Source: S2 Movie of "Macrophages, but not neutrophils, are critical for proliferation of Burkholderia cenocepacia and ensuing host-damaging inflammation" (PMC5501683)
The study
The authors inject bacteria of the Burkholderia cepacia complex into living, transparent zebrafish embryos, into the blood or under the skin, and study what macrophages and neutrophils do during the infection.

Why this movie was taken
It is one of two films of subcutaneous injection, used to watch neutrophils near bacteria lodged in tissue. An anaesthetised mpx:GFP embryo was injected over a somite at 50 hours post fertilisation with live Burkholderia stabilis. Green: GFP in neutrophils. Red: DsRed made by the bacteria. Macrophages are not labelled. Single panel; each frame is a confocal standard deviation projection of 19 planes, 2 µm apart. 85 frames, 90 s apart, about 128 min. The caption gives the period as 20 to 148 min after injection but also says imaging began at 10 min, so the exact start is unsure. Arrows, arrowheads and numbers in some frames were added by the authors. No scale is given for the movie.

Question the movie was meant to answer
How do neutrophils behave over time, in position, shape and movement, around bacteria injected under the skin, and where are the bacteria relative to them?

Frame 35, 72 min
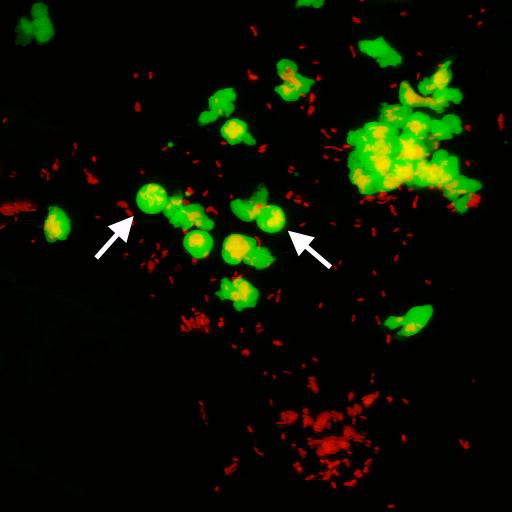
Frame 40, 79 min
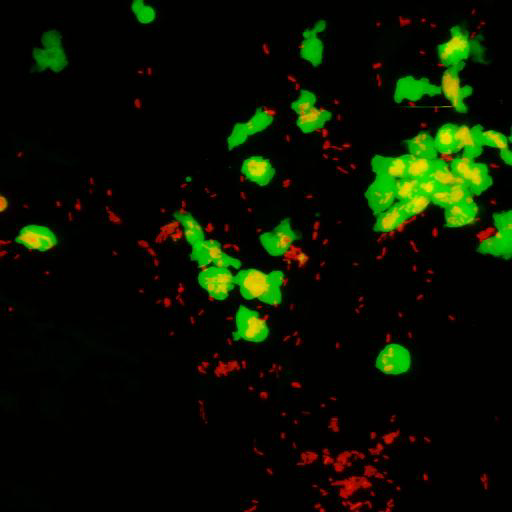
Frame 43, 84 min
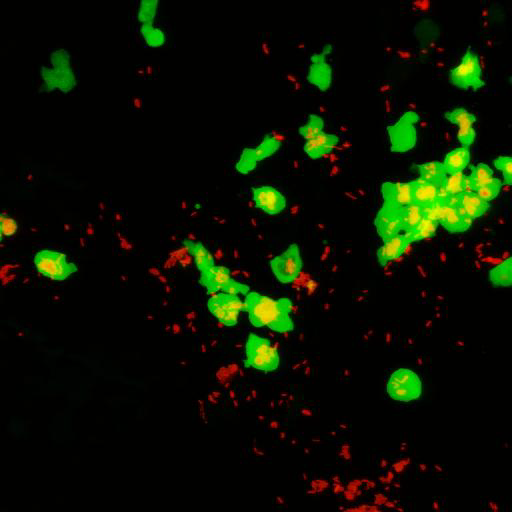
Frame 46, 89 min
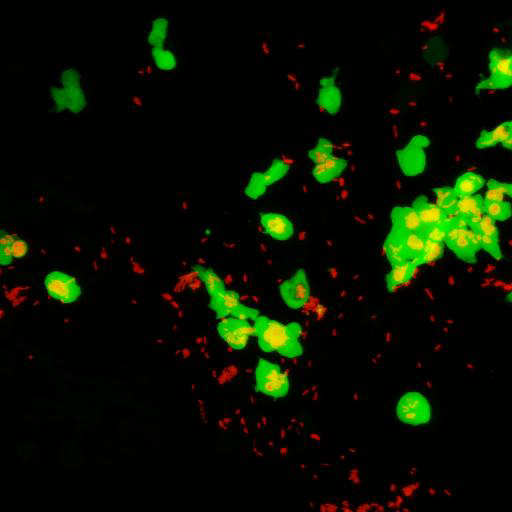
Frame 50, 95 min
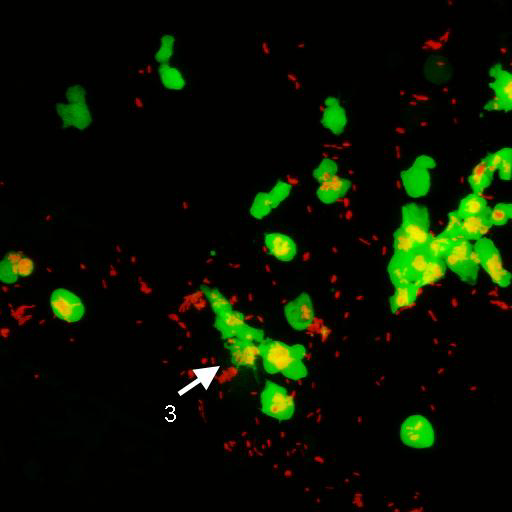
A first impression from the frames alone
Separated neutrophils burst in near-synchronous pairs, twice. Seen: neutrophils 1 and 2 lose GFP within the same 90 s interval (72 to 73 min), with intact loaded cells lying between them. Neutrophils 4 and 7, far apart, fail within one or two frames of each other (134 to 136 min). Chance pairing is possible with about nine losses, but two close pairs suggest that the cells share a clock (similar uptake time or load) or a common trigger (diffusible toxin, mechanical pull, embryo movement, light dose). Contact-spread lysis is a poor fit because cells in between survive. The cause is inference.

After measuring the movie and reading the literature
Paired neutrophil bursts fit chance timing
Two pairs of separated, bacteria-filled neutrophils (4 of about 10 bursts in one embryo) burst within one frame of each other, but that many close pairs is ordinary for random timing, although one or two truly linked pairs could not have been detected.

Neutrophils that engulf B. stabilis under the skin fill with bacteria, round up and burst. The first reader noticed that separated cells seemed to burst in pairs. Two such pairs are real, involving 4 of the 10 losses I could list in this one embryo. Cells 1 and 2 are whole at frame 35 and debris at frame 36, with a spill of GFP lasting essentially one frame. The second pair is looser: cell 7 leaks at frame 76 while cell 4 is whole, and cell 4 leaks at frame 77. In each case 3 of 3 tracked loaded cells nearby survive.

Does this need a shared clock or trigger? The limit comes first: with so few bursts the test would rarely detect one or two linked pairs. What it does show is that general pairing is excluded, since three or more linked pairs would have produced more than the two seen. And two close pairs are ordinary: random timing gives them in 71% of simulations for 10 losses and 40% for the 8 arrowed ones; intervals are no more clustered than random. If I keep only the six best-timed losses the figure falls to 12%, which is the result least favourable to chance.

The proposed causes gain little. Cell 7 was round for about 33 min before bursting and cell 4 for about 4 min, while another round loaded cell never burst in view. Brighter neighbours survived, although load is similar within each pair. Illumination shows no step. Movement is the strongest rival: tissue drift reverses between frames 35 and 36, with a post hoc P of 0.006 for the pairs. But similar jolts at frames 29-34 and 39 had no recorded burst, pair 2 lacks one of that size, and over all events P is 0.09. Spilled contents cannot be ruled out, yet nearer cells in the haze survived.

The paper shows pair 1 in Fig 5 and numbers the others in the movie; Figs 6, 7 and S6 add no burst timing. S1, at lower dose, has no burst in 32 frames viewed and cannot test pairing. Known spread of NET release is local and gradual.

Seen: the timing, the spill and the survivors. Untested: independence and the cause of bursting. Chance is sufficient, not proven; only many embryos at faster frame rates would decide.

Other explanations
Embryo or field movement as a common trigger (about 8%). For: drift reverses between frames 35 and 36, the largest velocity change in frames 36-85 (11.9 px), and line tearing peaks at frame 34 (1.20); pair-only P = 0.006, post hoc. Against: jolts of 9-12 px at frames 29, 30, 33, 34 and 39 have no recorded burst; tearing is as high at frames 18-20 (1.16-1.18) without one and absent at pair 2 (0.96-0.98), where the drift change is only 3.5 px; over 9 event frames P = 0.09.

Spilled contents of one cell killing the next (about 8%). For: the frame 36 haze covers both cells and NETosis can spread locally. Against: 3 of 3 tracked cells between them survive within the haze; pair 2 is 242 px apart with 3 of 3 tracked survivors. Differences in susceptibility could still allow it.

Shared uptake or load clock (about 6%). For: similar red load within each pair, and cells 1 and 2 are both round by frame 29. Against: rounding lags of 33 and 4 min in pair 2, and brighter survivors. First uptake could not be traced.

Light dose or illumination artefact (about 3%). Stable signals show no step at frames 36 or 76-77. Cumulative photodamage could raise the overall rate but would not pair cells; light dose was not varied.

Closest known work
Nearest: PMC5501683 (source, opened). Same bursts, pair 1 shown in Fig 5. Left as new: only the timing test, which finds no excess of pairs, and two losses without an arrow (frames 64 and 74).

PMC10980821 (passages opened): NETotic neutrophils induce secondary NETosis in nearby cells. Same: coupled neutrophil death. Differs: in vitro, spatially restricted, growing over tens of minutes.

PMC8298094 (passages opened): zebrafish pioneer neutrophils round up and violently release contents. Same: rounding then release. Differs: wound swarms, no paired timing in the passages read.

PMC5976802 (passages opened): neutrophils die after engulfing subcutaneous Shigella in virus co-infected zebrafish larvae. Same: site and death after uptake. Differs: pathogen, no synchrony in the passages read.

PMC7372224 (passages opened): connexin and calcium signalling coordinates zebrafish neutrophils at wounds. Same: cell-to-cell signalling. Differs: migration, not paired lysis.

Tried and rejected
First drift estimate used the raw red channel with the white arrows in it; redone with arrows and neutrophils masked. Global haze flags pair 1 sharply and pair 2 weakly, and slow haze at frames 50-70 hides other bursts, so the census is by eye. The automatic track of cell 2 after its burst locks on to a neighbour and was discarded. Circularity of cell 1 and of a middle cell (b2) was unusable because they touch neighbours. A positive control for the pair test showed that it sees 4 or more linked pairs every time but rarely sees one or two, so the first confidence of 85% was lowered to 75%. Scale was not used; distances are in pixels and cell diameters.

